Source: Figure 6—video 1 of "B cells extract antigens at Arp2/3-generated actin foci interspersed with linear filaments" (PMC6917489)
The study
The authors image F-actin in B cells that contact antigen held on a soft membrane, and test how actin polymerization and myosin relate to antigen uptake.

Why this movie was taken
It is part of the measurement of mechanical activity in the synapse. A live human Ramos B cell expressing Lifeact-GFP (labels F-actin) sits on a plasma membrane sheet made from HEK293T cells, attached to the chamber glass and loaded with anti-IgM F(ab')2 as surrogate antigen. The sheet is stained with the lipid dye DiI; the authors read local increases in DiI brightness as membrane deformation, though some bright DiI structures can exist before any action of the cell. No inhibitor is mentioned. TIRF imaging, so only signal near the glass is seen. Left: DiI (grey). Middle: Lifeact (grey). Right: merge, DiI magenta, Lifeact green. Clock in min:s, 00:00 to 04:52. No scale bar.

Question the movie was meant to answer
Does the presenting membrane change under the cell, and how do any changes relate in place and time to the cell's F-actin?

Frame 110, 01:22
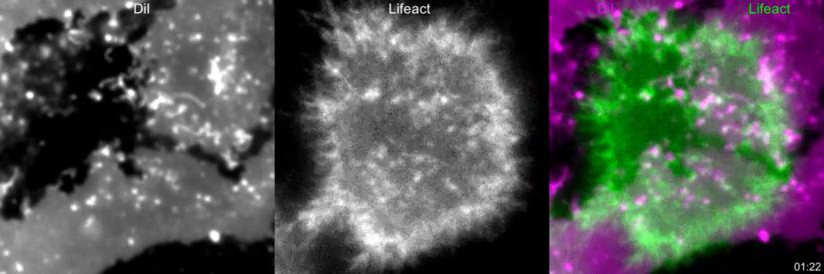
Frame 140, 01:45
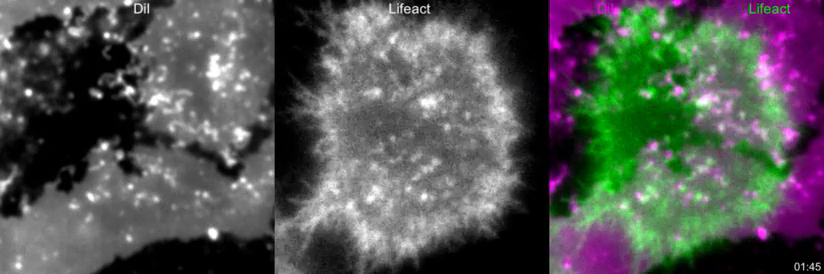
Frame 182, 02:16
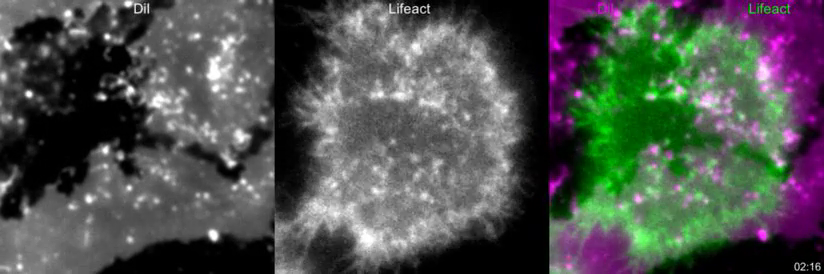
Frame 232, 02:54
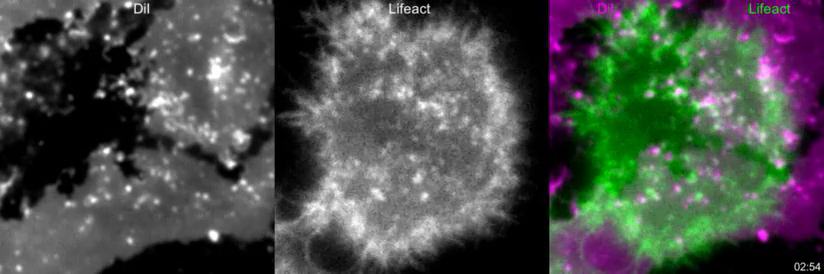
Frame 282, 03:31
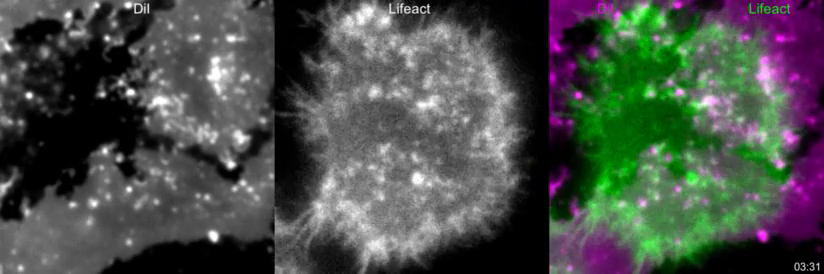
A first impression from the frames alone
A few fixed sites fire again and again for minutes, so foci over the lower sheet are not new each time. Seen: the close-ups show bright Lifeact at the same few positions. One site is bright at frames 134-145, again at 189-278, and again at 323-390. A second stays at one position from about frame 134 to 234. The notch-tip site flashes near frame 101, dominates at 256-289, breaks up, and is bright again at 356-390. The notes often treated these as separate, short-lived foci. Inference: something outlasting the filaments marks the place, such as an engaged receptor cluster, a membrane fold or a curvature trap. The visible turnover would then be pulsing of a persistent machine. If so, force is applied repeatedly to one antigen cluster, which could matter for extraction by fatigue.

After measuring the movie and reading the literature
Actin spots linger and relight at favoured places
Under one B cell, about 35% of the actin spots that went dark (32 of 91) lit up again at the same place within a minute, against 20% expected from dark places nearby, but most did not return, and what marks the favoured places was not identified.

What cannot be decided comes first: nothing in this movie labels antigen, receptor or actin nucleator, and no test here separates a mark left by an earlier burst from a place that was favoured throughout. The cause is therefore untested, and so is extraction by fatigue.

What is seen is narrower than the first reader's claim. After removing duplicate frames and drift, only one of three named sites, A, clearly brightens and fades repeatedly, and it contains neighbouring sub-spots. B is mainly one focus of about 105 s. The notch-tip site is nearly continuous. Long foci are a minority: 6 of 142 tracks lasted at least 67 s.

Across the lower sheet, about 32 of 91 spots that went dark relit within 60 s, 35% against 20% at dark places nearby. Most did not return, and crowding alone accounts for over half of the rate. The excess vanishes when the image frame is moved over time. There is no preferred interval. Counting one cell per movie, the excess is clear in 3 of 4 untreated or DMSO Ramos cells, borderline in video 11, and not detected in one SMIFH2 cell. Long pattern persistence is weaker in the other cells.

The marker remains open. The excess around the gap and on the upper sheet, and similar 24 s persistence on anti-MHC substrates, favour fixed places in the cell's cortex. Several measurements point the other way. DiI is already raised before ignition, tends to lead rather than follow Lifeact, and is higher where relighting occurs (p=0.036, uncorrected). Actin and antigen maps overlap in video 11, and the featureless gap core has almost no bright foci. Pattern persistence is greater, not smaller, under CK666, so Arp2/3 is not shown to hold the sites. I put cortical sites at 45%, a membrane or antigen cue at 35%, and dimming or relaying foci at 20%.

First and repeat onsets carry a DiI rise of about 3-5% of sheet brightness. Pulling and close apposition are not distinguished.

The source paper calls foci stochastic and mostly shorter than 5 s in mouse cells; I found no report of site recurrence in the text and figures examined, including Figure 6. The nearest paper opened, PMC8236648, already describes stable actin foci in germinal-centre B cells. What is left is the measured relighting excess in Ramos cells: a modest new case of a known kind.

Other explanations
1. A membrane fold or antigen/BCR cluster marks the place (about 35%). For: DiI is already higher before ignition than nearby (0.055 vs 0.010 of sheet level on the lower sheet, 0.073 vs 0.003 on the upper); DiI changes 15 s before Lifeact correlate better than 15 s after (0.205 vs 0.131, peak 0.224 at zero lag); relighting sites had more DiI at switch-off (0.091 vs 0.041, p=0.036, uncorrected); mean Lifeact and antigen maps correlate 0.48 in video 11, ARPC2 and antigen 0.53, near zero at 8 px; Lifeact and DiI mean maps correlate 0.28 in two movies, 0.06-0.07 at 6 px. Against: excess around the gap; similar persistence on MHC substrates; B began over plain sheet and its DiI rose later (1.11 to 1.36 between frames 120 and 232); C anticorrelates with DiI (-0.16).
2. Continuous foci that dim, or sub-spots relaying in one place (about 20% as the main cause). It describes C, the long B episode and part of A. Because dark means below a threshold, a dim persistent focus may also enter the relighting count; this is not excluded.
3. Chance recurrence. Neighbours reach 20% of the 35%, more than half of the rate; it does not explain the excess.
4. Drift, repeated frames, fixed camera pattern: corrected, or inconsistent with switching. Lifeact bleed into DiI is unlikely (gap DiI 0.01 of sheet); DiI bleed into Lifeact was not measured.
5. Repeated pulling. DiI rises slightly at onset: lower sheet 0.036 first (n=87), 0.026 repeat (n=62); upper 0.033 (n=94) and 0.048 (n=54), all CIs above zero against neighbours. Pulling and close apposition are not separated, and DiI tending to lead rather than lag counts against actin-first pulling.

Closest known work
Nearest opened: PMC8236648 (passages). Germinal-centre B cells form WASp-dependent actin foci at antigen-contact protrusions, classed stable up to 20 min. Same: long-lived actin foci at antigen contact. What is left as new here: an excess of relighting at the same place after darkness, in Ramos cells on membrane sheets; no such test in the passages read.
PMC6599028 (opened, passages): B cell actin patches produce local forces and extract antigen; antigen lengthens patch lifetime. Gel substrate; no relighting test in the passages read.
PMC4355629 (opened, passages): T cell foci polymerize at TCR microclusters with high turnover, and ligand dots set their positions. Same as the antigen-cluster reading; imposed sites, T cells.
PMC6917489 (source, opened): same movie; stochastic short foci, no site memory.
PMC10202956, PMC5802837 (abstracts only): podosome oscillation. PMC5511353 (abstract only): flat clathrin lattices as actin-controlled hubs.

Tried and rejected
Preferred interval: none above red noise. Gap as a clean no-membrane control: inconclusive. Actin-before-membrane order: not supported; DiI tends to lead or coincide. DiI spikes at frames 128-130: registration glitch. Generality of long persistence: weaker elsewhere. Pattern correlation at 12 s is 0.74 in the main cell but 0.36 in video 5 DMSO, 0.44 in video 11 and 0.59 in fig6-video2; in the mouse cell of video 2 it is 0.19 at 12 s and 0.13 at 96 s (0.06 shifted). Fatigue extraction: untestable here. Not run: history versus fixed-heterogeneity test, level-matched neighbours, site-clustered bootstrap, moving-frame control in videos 5 and 11, relighting under CK666, fig6-videos 3 and 4.

